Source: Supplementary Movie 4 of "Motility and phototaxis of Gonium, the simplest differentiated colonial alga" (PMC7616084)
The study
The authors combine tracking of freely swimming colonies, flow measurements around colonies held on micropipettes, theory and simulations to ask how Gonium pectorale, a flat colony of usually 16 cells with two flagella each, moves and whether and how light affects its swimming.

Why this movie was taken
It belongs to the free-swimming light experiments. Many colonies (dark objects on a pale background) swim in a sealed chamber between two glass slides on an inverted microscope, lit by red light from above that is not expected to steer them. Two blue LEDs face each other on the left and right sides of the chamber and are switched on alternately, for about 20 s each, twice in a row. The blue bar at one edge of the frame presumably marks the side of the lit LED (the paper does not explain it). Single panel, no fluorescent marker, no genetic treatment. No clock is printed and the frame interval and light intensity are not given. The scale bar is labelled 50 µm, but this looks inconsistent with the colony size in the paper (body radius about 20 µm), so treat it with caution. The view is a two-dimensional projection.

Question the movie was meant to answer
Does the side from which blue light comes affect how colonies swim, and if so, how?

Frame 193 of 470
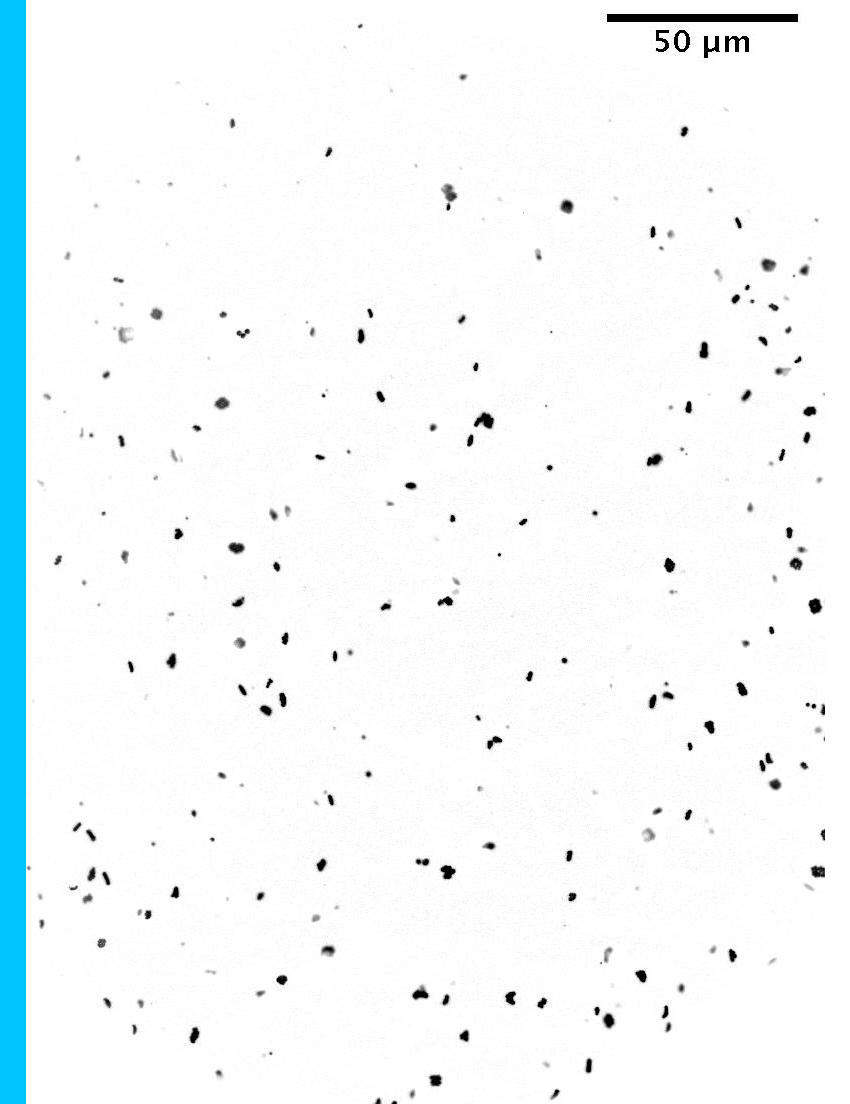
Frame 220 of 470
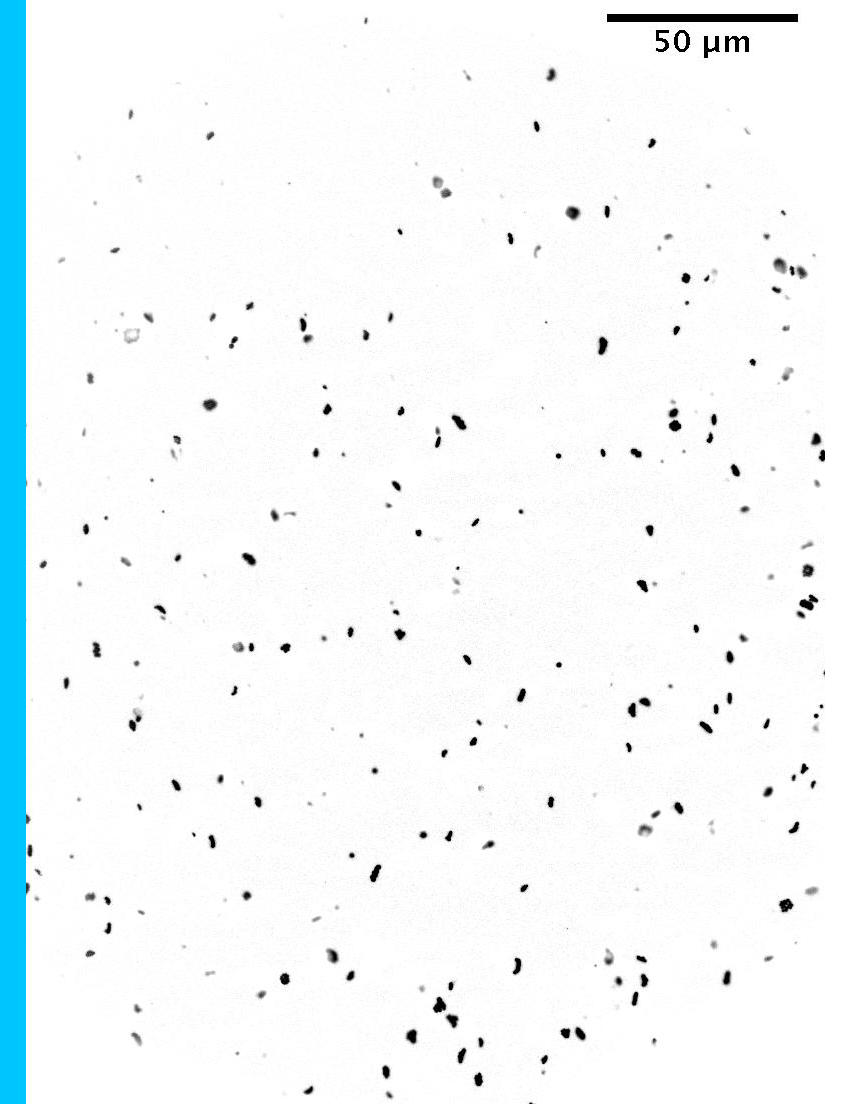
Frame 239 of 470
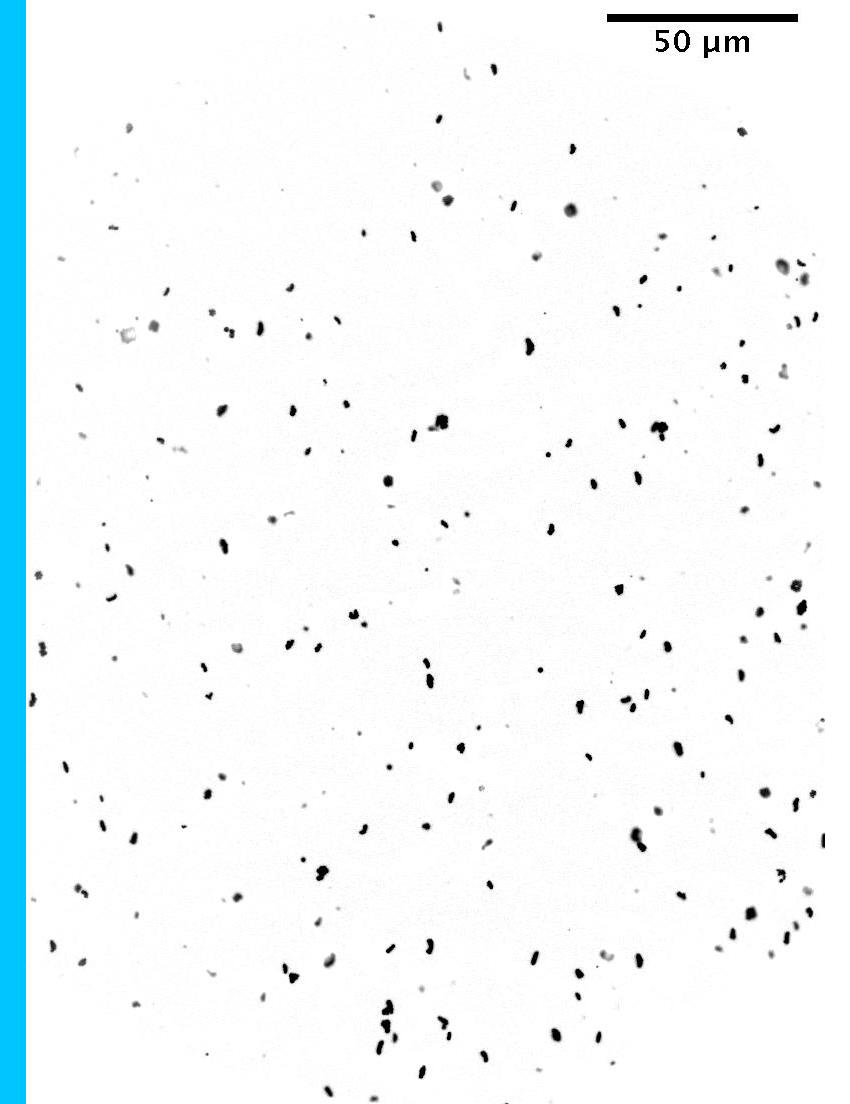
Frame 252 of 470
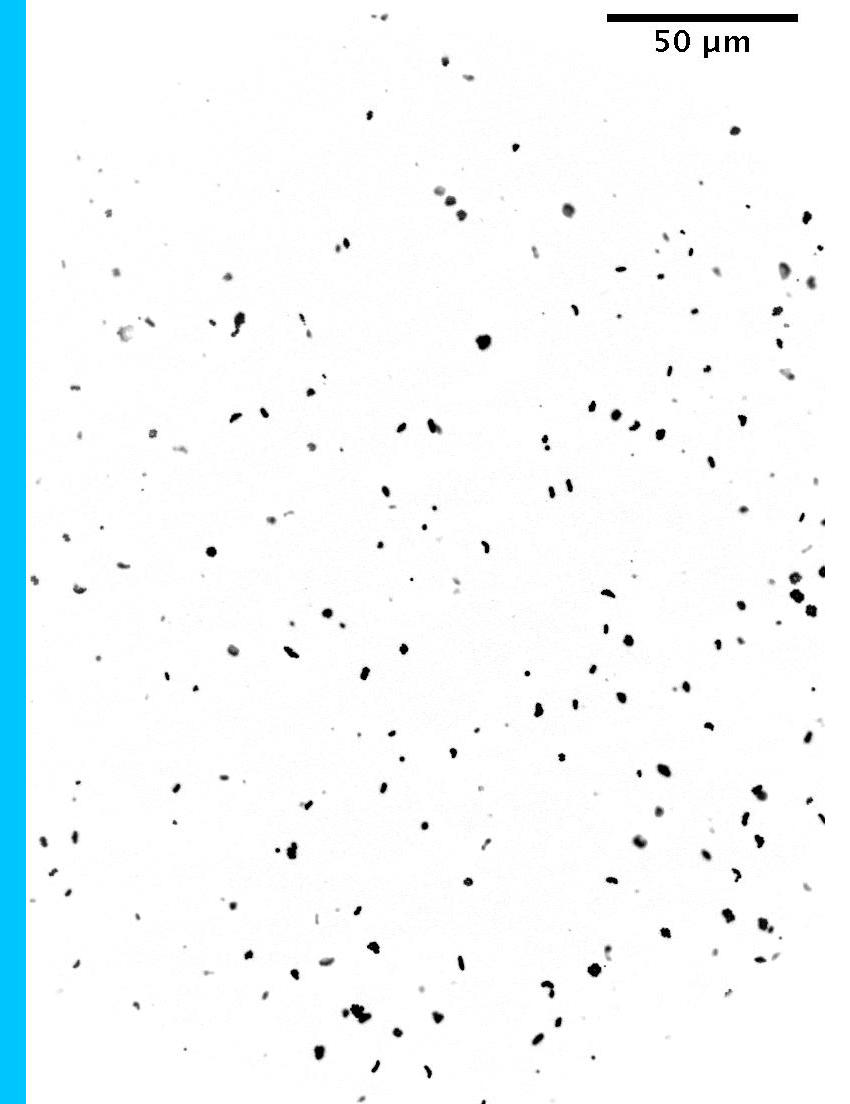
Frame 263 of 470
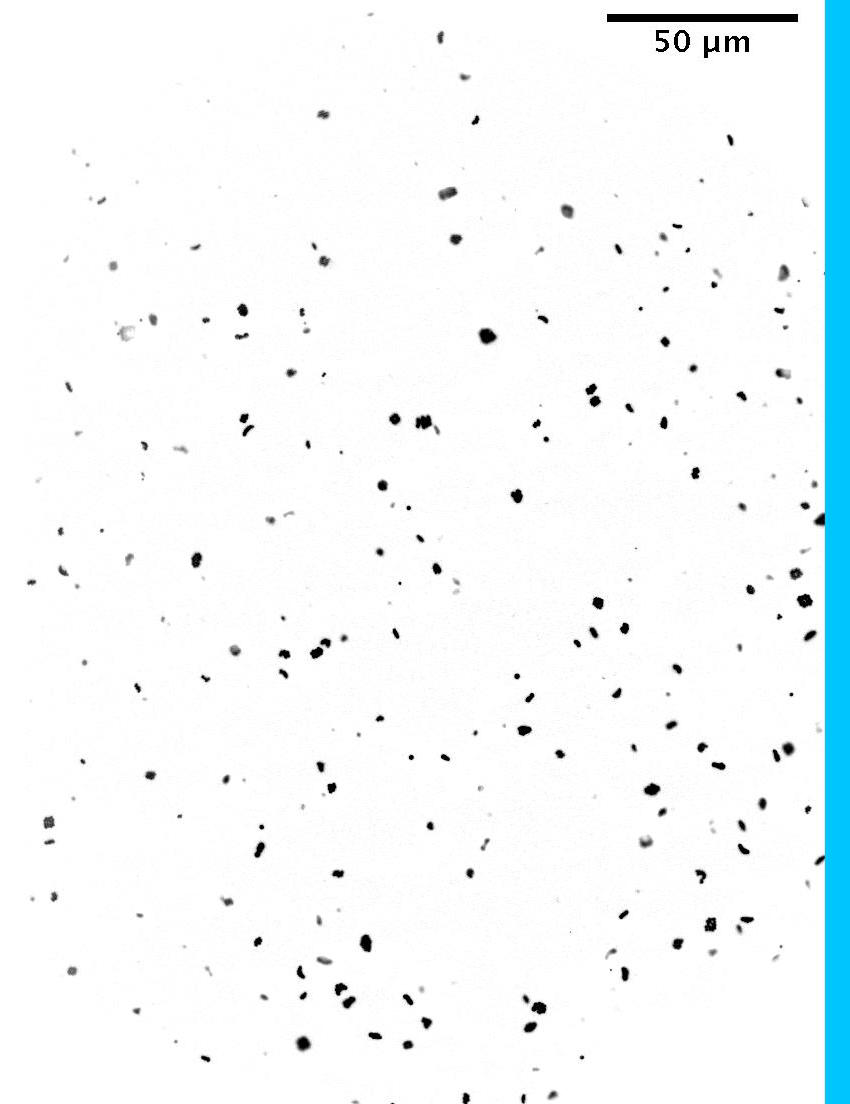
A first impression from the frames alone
A light switch can turn a steady large swimmer into a long face-on stall. Seen: one large colony runs left edge-on for about 50 frames (193-242), opens face-on at the second switch (about 252), then makes almost no headway until at least 322. A second large colony runs right for about 80 frames (295-376), opens face-on at the third switch (by 389) and stays nearly in place to the end. Large plates at the right edge also went face-on and stalled at the first switch (146-175). Inference: a turn that swings through depth may drive the plate against a slide, where it is held face-on by its own thrust and wall flow. Reorientation would then carry a trapping cost that in-plane turns avoid. This goes beyond the notes' passing slow states by tying their onset to the switch. Alternatives: swimming along the viewing direction, or chance contact with the glass.

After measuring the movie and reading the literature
Some algal colonies stall face-on after light switches
After the light changes sides most flat Gonium colonies turn and swim on, but a few (6 of 151 tracked runners) tip face-on to the viewer and stay almost in place for 5 to 18 seconds, possibly held against the top or bottom glass.

The decisive tests are missing or only partly favourable. Depth was not recorded, no second switching movie exists, and when all stall times are shifted together the link to the switch is p=0.021 with inferred switch times but 0.079 with the printed bars; shorter windows give 0.10-0.30.

Gonium is a plate that swims along its own axis: edge-on when crossing the image, a disc when facing a slide. Colony A runs left at 3.8 px/frame, opens to a disc over frames 241-254 and moves only 39 px in the next 69 frames. It then escapes and swims normally. Colony B, slower and helical, opens at 383-388 and stays nearly in place to the end. The bars at the last two switches appear about nine frames late relative to the population's slowing; A opens before its bar. The stall claimed at the right edge is not sustained.

Eleven face-on stalls of at least 30 frames were found; nine start edge-on, and nine of 11 begin within 36 frames of an inferred switch (eight of 11 by bars). Among tracks with full coverage, 6 of 151 runners stalled after a switch and 0 of 122 in matched steady light; the first switch gave 0 of 51. So this is a rare outcome in one film, and most colonies reverse in 18-26 frames.

Why they stall is not established. Seven of 11 clearly spin, in both senses, so with fixed handedness some face each slide; four of 11 spin no more than inert discs and could be stuck. Five of 11 clearly resume. A's speed would need about 600 µm of depth, probably more than the chamber has, and B's focus is constant: both favour glass contact. A does not spin slower than while running, which gives no support for wall drag; B does. Optical signs of opposite depths are weak. Slow turning, a weakened photoresponse and adhesion remain open.

The paper reports a few seconds' slowdown and out-of-plane turning; Figs 6, 7 and 12 mark no long stall, though Fig. 12 shows widely spread turning times. Trapping of ciliated swimmers at surfaces is known, and that paper says pullers orient away from walls, against my reading. What is left as new is a possible link between a light-forced turn and a long face-on stall. A deeper chamber, focus stacks and many switches would decide it.

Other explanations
1. Slow tail of ordinary turning, no wall: about 20%. For: median reversal 18-26 frames, but 17 of 123 colony-switches had not turned by 70 frames, and Fig. 12 shows reorientation times spread about fivefold. Against: little net motion for up to 107 frames. Needs single-colony depth tracking; cannot be run.

2. Weakened or confused photoresponse: about 12%. For: B's slower spin; the paper reports lit-side flagellar drop and about 10% erratic trajectories at 40 lux. Against: A's undiminished spin. Light intensity is unknown here.

3. Adhesion to glass: about 8%. For: 4 of 11 stalls without clear spin. Against: A and others resume.

4. Free swimming along the viewing axis: about 5%. Hard to fit A's speed and B's constant focus.

5. Chance contact with no link to the switch: about 5% as the whole account. For: 2 of 11 stalls outside the windows, 0 of 51 at the first switch, bar-timed joint-shift p=0.079. Against: 0 of 122 in matched steady windows.

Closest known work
Nearest for the experiment: PMC7616084 (opened, source): same passing slowdown and out-of-plane turning; no lasting stall or wall.

Nearest for the mechanism: PMC3794946 (opened by search words): Volvox and Tetrahymena trapped for tens of seconds at a water-air interface, citing stable Volvox near a solid wall; no light trigger. It says pullers orient away from walls, which goes against my reading since Gonium is a puller.

PMC9586295 (opened by search words): cites theory that walls turn pullers to approach or leave perpendicularly; measures a single-celled alga; no light trigger.

PMC10300678 (opened by search words): model swimmers near walls; no phototaxis.

PMC2920248 (opened by search words): Volvox flow arrest on light; no wall stall in those passages.

PMC5471259 and PMC7616094: search results only, not opened.

Left as new: only the possible link between a light-forced turn and a long face-on stall in Gonium.

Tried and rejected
Repeated frames: none. Stall length, speed and shape thresholds varied: enrichment stayed, but fell from a rate ratio of about 8 to 3.4-3.8 when shape was ignored. Joint-shift test: weaker than the independent test and not below 0.05 with bar times. Identity swaps: the frame series for the 11 events shows no obvious swap at onset, though neighbours come close in several and late movement in 4 events could be a swap. Right-edge stall: rejected. Earlier count of 6 clockwise spinners corrected to 3 clear ones, because inert discs reach 3.9 degrees/frame. Focus as depth: confounded by posture and size. Windows and thresholds were set after seeing the data.

